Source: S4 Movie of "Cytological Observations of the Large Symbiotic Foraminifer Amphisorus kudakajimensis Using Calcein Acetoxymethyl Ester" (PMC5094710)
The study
The authors stain living specimens of this single-celled, shelled reef organism, collected in Okinawa, with calcein AM and use confocal microscopy to look at the cytoplasm inside the many-chambered shell (test) and at the reticulopodia, its thread-like pseudopodia.

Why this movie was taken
To follow the living cytoplasm over time in a single focal plane. Green is calcein, released from calcein AM by esterases in living cells; it labels cytoplasm and reticulopodia. Red is autofluorescence of the symbiotic dinoflagellates, which can also show some yellowish-green autofluorescence. Single panel; the printed clock runs from 0 to about 120 s over 42 frames, about 2.9 s apart. Scale bar 50 µm. The exact region is unsure: the caption says the boundary from outer to intermediate chambers, but the frames fit better the figure of intermediate to inner chambers, with a fine reticulopodial network on the test surface; the S3 and S4 captions may be swapped.

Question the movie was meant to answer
Over two minutes, what, if anything, moves or changes in the chamber cytoplasm, the dinoflagellates and the fine reticulopodia, and where?

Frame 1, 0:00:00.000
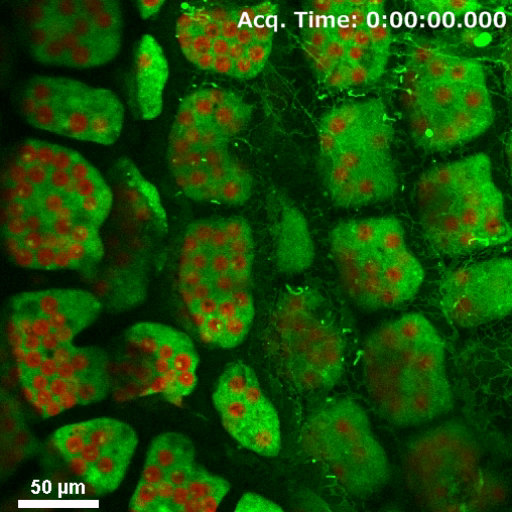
Each of these many compartments belongs to one giant cell: *Amphisorus* divides its calcite test into chamberlets, about 40-70 µm across here, and its cytoplasm is known to run between them through narrow passages. The cytoplasm fills most chamberlets with calcein, so its esterases have cleaved the dye and its membranes are holding the product in; the unstained gaps are mainly shell wall. Within it sit dinoflagellate symbionts, roughly 10 µm autofluorescent spheres that photosynthesise and, as known from related forams, feed the host. They crowd some chamberlets and are few or absent in others in this plane, which may reflect focal depth as much as true distribution.

Outside the wall, the cell spreads reticulopodia, a branching web of fine threads over the test surface, densest on the side where the chamberlets look hazier, probably because the focal plane there grazes the surface. In other forams, microtubules in such threads support rapid two-way transport, extension and retraction. The short bright rods and round bodies among them could be thickened pseudopodial cytoplasm, carried particles or attached microbes; one frame cannot decide.

The cell therefore starts alive and stained, with its network already deployed. The recording will test whether chamber cytoplasm and symbionts move as readily as the threads.

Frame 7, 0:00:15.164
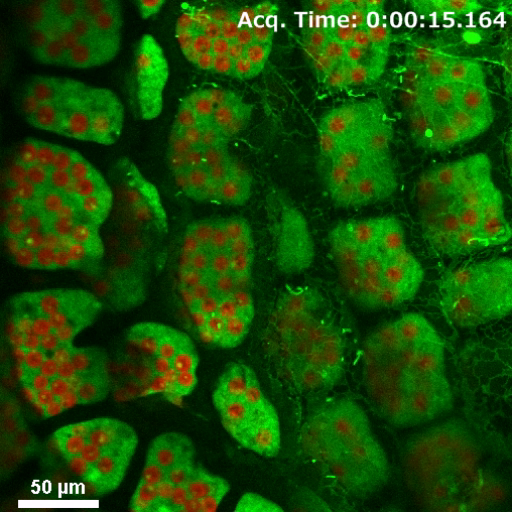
The reticulopodial system is the most active part of the cell over these 15 s, while its chamber cytoplasm stays largely in place. Near the upper right edge, a bright oval body about 11 µm long shifts about 7 µm toward a dim autofluorescent patch, averaging 0.4-0.5 µm/s, and a thin strand links it to the web during part of the run. That would suit cargo or a cytoplasmic thickening carried along microtubules, which are known to guide two-way transport in foram reticulopodia [PMC10361809], although an independently moving microbe is possible.

On the long thread between the crowded top chamberlet and the square chamberlet below its neighbour, small bright beads differ from frame to frame. This probably reflects traffic or turnover too fast to follow at this sampling, since the thread itself keeps its course.

Most short rods and the compact round body over the neighbouring chamberlet stay put. This weakens the idea that they are cargo in rapid transit and leaves attached microbes or anchored pseudopodial material. Inside the chamberlets, symbionts keep their neighbours and mostly shift by less than 1 µm, so there is no sign of bulk streaming between compartments. The retained calcein shows the cytoplasm is still intact, so this stillness need not mean damage.

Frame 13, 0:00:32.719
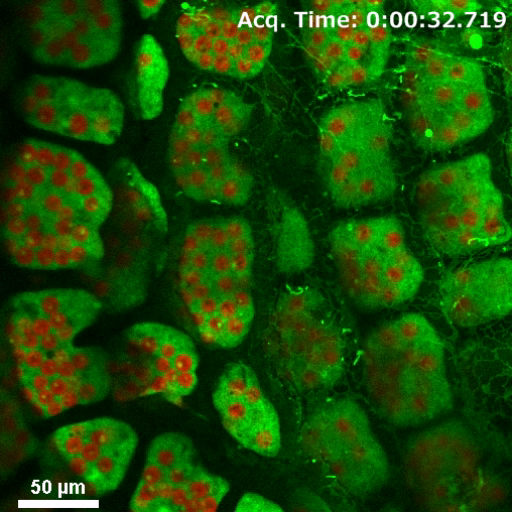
The bright body near the upper right edge reverses: its earlier run ends, and it backs off about 3.5 µm from the autofluorescent patch in 17.5 s, averaging 0.2 µm/s, so it now lies only about 4 µm from where it began. It also shortens and becomes nearly round by about 27 s, then slightly oval with a different long axis. Back-and-forth movement suits cargo or a cytoplasmic swelling on a two-way transport strand, or one being pulled back by a tether. The shape change would fit soft cytoplasm relaxing, but an elongated microbe turning end-on would look the same.

The cell otherwise holds its web: the main strands, short rods and compact round body keep their places, so these look anchored on this time scale. A few tiny particles beside the notched upper chamberlet shift by a few micrometres, probably local transport.

Most symbionts still move by less than 1 µm and keep their neighbours. One near the lower margin of the large left-hand chamberlet shifts almost 2 µm toward the wall, but the chamber cytoplasm shows no bulk flow in this plane.

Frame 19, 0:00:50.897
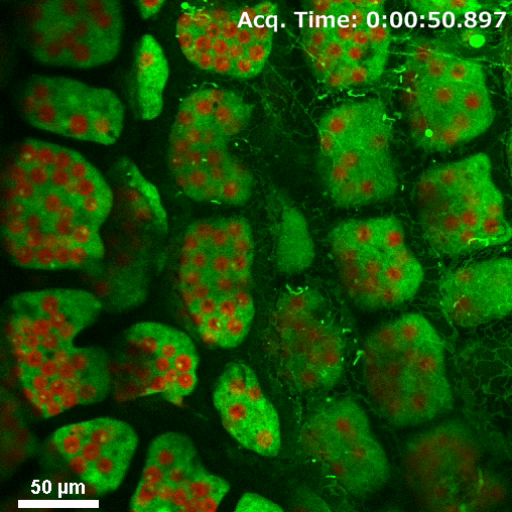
The bright body near the upper right edge almost stops travelling, with a net shift below 1 µm in 18 s, but it turns in place: it stays slightly oval while its long axis swings by roughly 80-90 degrees. Turning without travel weakens the idea that its shape simply follows pulling along one strand. A soft swelling tugged from changing directions, or a tethered microbe tilting, would both fit.

The reticulopodia instead show small local changes. A bead becomes bright at about 36-39 s on the strand crossing the chamberlet to the right of the crowded top one, then creeps about 2 µm along it, which suggests slow local transport. The strand junction beside the upper right chamberlet starts to brighten late in the interval without moving. The cell keeps its main strands, and the compact round body and most short rods stay put for a third interval, so these are probably tethered rather than briefly paused.

Inside the chamberlets, symbionts jostle mostly by less than 1 µm, with a few shifts of 1-2 µm, without changing neighbours. Slow cytoplasmic stirring or slight focal change could do this; neither amounts to flow between chamberlets.

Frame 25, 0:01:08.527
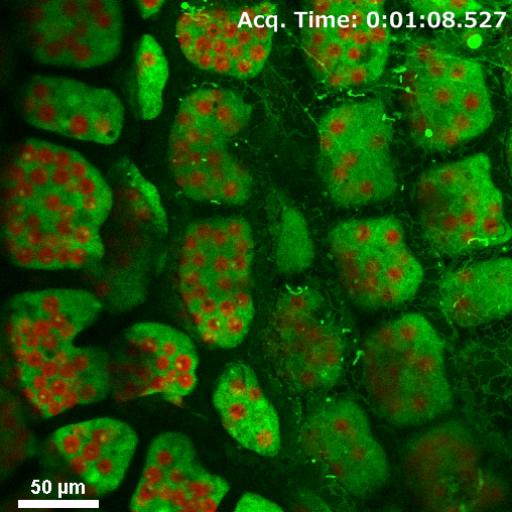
The cell now gathers cytoplasm or cargo at local points along its reticulopodia while the wider web stays anchored. On the long thread between the crowded top chamberlet and the square chamberlet, a bead brightens sharply within the first 4 s, at a spot that was already a faint node, and persists. The strand junction beside the upper right chamberlet reaches a higher brightness by about 55 s and holds it. Local filling with calcein-loaded cytoplasm, or arriving cargo, could explain both, since two-way transport runs along foram reticulopodia [PMC10361809]. A strand rising slightly into focus remains possible, because no travel into either spot is resolved.

The bright body near the upper right edge moves about 1.5 µm, under 0.1 µm/s on average, with more than half of that in the last 2-3 s as it heads back toward the autofluorescent patch. The compact round body and most rods stay fixed.

Symbionts typically shift by about 0.4 µm, with almost no net direction in the right-hand chamberlets. Their neighbours and the chamberlet outlines persist, which again argues against streaming and points to local jostling rather than whole-field drift.

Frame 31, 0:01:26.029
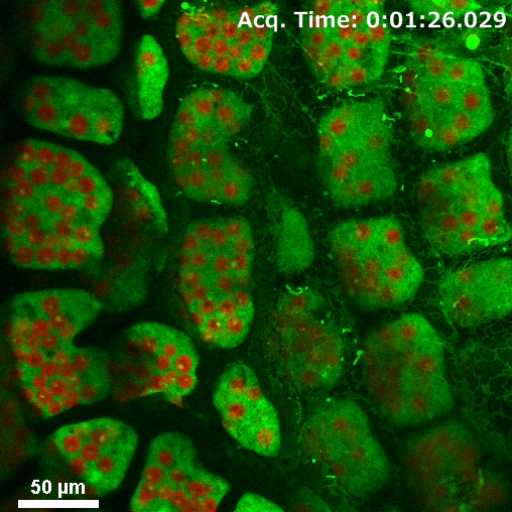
The bright body near the upper right edge briefly moves again: in the first 6 s it travels about 2 µm toward the autofluorescent patch at 0.35 µm/s, close to its early speed, then stops and comes back by less than 1 µm. Its net shift of little more than 1 µm over 17.5 s hides this short excursion. Repeated short runs with returns suit a swelling or cargo on a two-way strand held by a tether, or a tethered microbe rocking, better than a complete stall.

The cell keeps the bead on its long thread near the same node, shifting it by less than about 1 µm while its brightness fluctuates. The junction beside the upper right chamberlet stays bright, so its earlier gain lasts at least through this interval. Persistence at both sites fits locally held cytoplasm or cargo, although a lasting focal change could look similar. The compact round body and most rods remain fixed.

Symbionts again mostly move less than 1 µm and keep their neighbours. That fits local cytoplasmic jostling, still without streaming between compartments.

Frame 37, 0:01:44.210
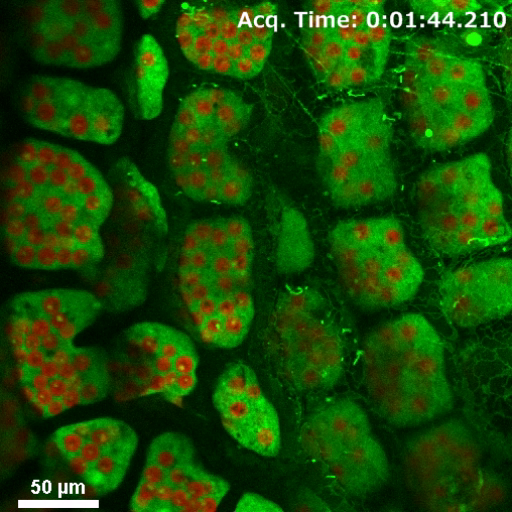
The cell redistributes material along its long thread: the bead that sat at one node loses its compact form, and from about 95 s several smaller beads appear beside it over roughly 7 µm of thread, on the side toward the crowded top chamberlet. This fits stored cytoplasm or cargo being released into transport, although at this sampling each bead cannot be followed from the original one.

The bright body near the upper right edge jumps back from the autofluorescent patch by about 1.7 µm in 3.6 s, nearly 0.5 µm/s, drifts on, then partly returns; its net shift is about 2 µm. Repeated reversals with turning of its long axis fit a swelling under changing tension, or a tethered microbe rocking.

The junction beside the upper right chamberlet dims modestly after about 90 s but stays distinct, so it may be losing a little cytoplasm or focus. The rods and compact round body keep their places.

Most symbionts again shift by less than 1 µm. In the small elongated chamberlet near the lower centre, three of four shift about 1 µm in a similar direction while the fourth stays, which suggests slight local stirring. No symbiont passes between chamberlets, so streaming remains undetected in this plane.

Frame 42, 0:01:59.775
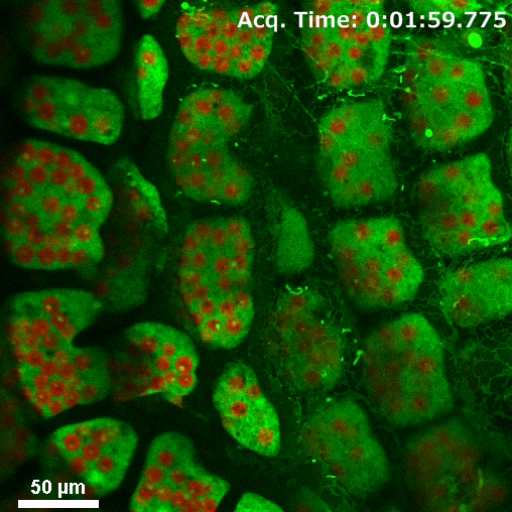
The cell ends the recording with traffic and growth on its web. On the long thread, several beads stay near the old node, while one between it and the crowded top chamberlet moves about 3 µm toward that chamberlet in the last 10 s, about 0.3 µm/s, as transport along a microtubule track would do. A strand from the lower margin of the neighbouring top chamberlet brightens and lengthens by about 3 µm toward the long thread, so the cell is probably extending a new reticulopodial branch; a strand settling into focus from one end would look similar.

The bright body near the upper right edge rocks and turns, with a net shift of about 1 µm. The junction beside the upper right chamberlet stays bright and in place. The rods and compact round body hold their positions.

Symbionts mostly jostle by less than 1 µm and none crosses between chamberlets, while the cytoplasm still retains calcein.

Over two minutes, then, transport and remodelling are visible on the surface web, against a largely fixed framework and with only local movement inside the chamberlets. Faster particles could still be missed or left unlinked between frames about 3 s apart, and exchange through passages outside this plane would go unseen.

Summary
*Amphisorus* is one giant cell whose cytoplasm fills many chamberlets, houses photosynthetic dinoflagellates, and spreads reticulopodia over the test surface. The calcein signal falls by only about 4% in two minutes, so the cytoplasm holds its cleaved dye and its membranes remain intact.

From 0 to 15 s a bright body near the upper right edge ran about 7 µm at 0.4-0.5 µm/s, then reversed by about 3.5 µm by 33 s. Afterwards it turned and rocked over a few micrometres, with pauses and short moves of 0.35-0.5 µm/s near 66-74 s and 86-90 s, as a tethered swelling or microbe might. Between about 45 and 55 s a bead brightened on the long thread and a strand junction beside the upper right chamberlet brightened; both held their places. From about 95 s the bead broke into several smaller ones, one of which moved about 3 µm along the thread by 120 s, and a nearby strand lengthened by about 3 µm.

Main strands and most rods stayed anchored. Symbionts typically moved about 0.4 µm per interval and 1 µm over the movie, with a few reaching about 5 µm and none seen crossing between chamberlets.

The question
The movie answers it partly. On the surface web, cargo-like bodies and beads move, pause and reverse, and at least one strand appears to grow, shown from 0 to 33 s, 51 to 55 s and 95 to 120 s. In the chamberlets, symbionts shift locally or change focus without streaming between compartments in this plane. Most strands remain in place, and the field itself barely drifts.

It cannot show how much fast reticulopodial transport is missed at 2.9 s intervals, nor can one plane exclude flow through deeper passages. The frames alone do not place the region within the test. The companion S3 movie, listed as fine surface reticulopodia, instead shows mainly foamy, vacuolated chamber cytoplasm, while the surface web is plain here, so swapped captions look likely.

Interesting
1. A small calcein-excluding spot lies in the lower right corner of an upper-left chamberlet throughout, broader and paler at 0 s, then sharper and changing shape through 120 s. It could be a persistent vacuole that deforms or moves slightly through the plane. Moderate confidence in its persistence, low in identity; fast z-stacks with a membrane or fluid-phase dye would test it.

2. Symbionts seem to move through depth. In a right-hand chamberlet, one becomes distinct near the outer side from about 50-60 s and another drifts about 5 µm over the movie; a second emerges in the narrow upper-left chamberlet by 120 s. Slow cytoplasmic mixing could reposition algae for light or exchange. Moderate confidence in movement, low in function. 3D tracking with fixed shell references, changed light and cytoskeletal inhibitors would test it.

3. A bead waits about 40 s at one node of the long thread before breaking up into smaller beads. The node may be a branch point where cargo stalls until a track becomes available. Moderate confidence in the sequence, low in the cause; faster imaging with a microtubule label would show whether the beads leave along one track.

4. Most surface rods and the compact round body stay fixed for two minutes. They may be attached microbes or anchored cytoplasm. High confidence in their stability, low in identity; DNA staining, bacterial FISH and electron microscopy would decide.

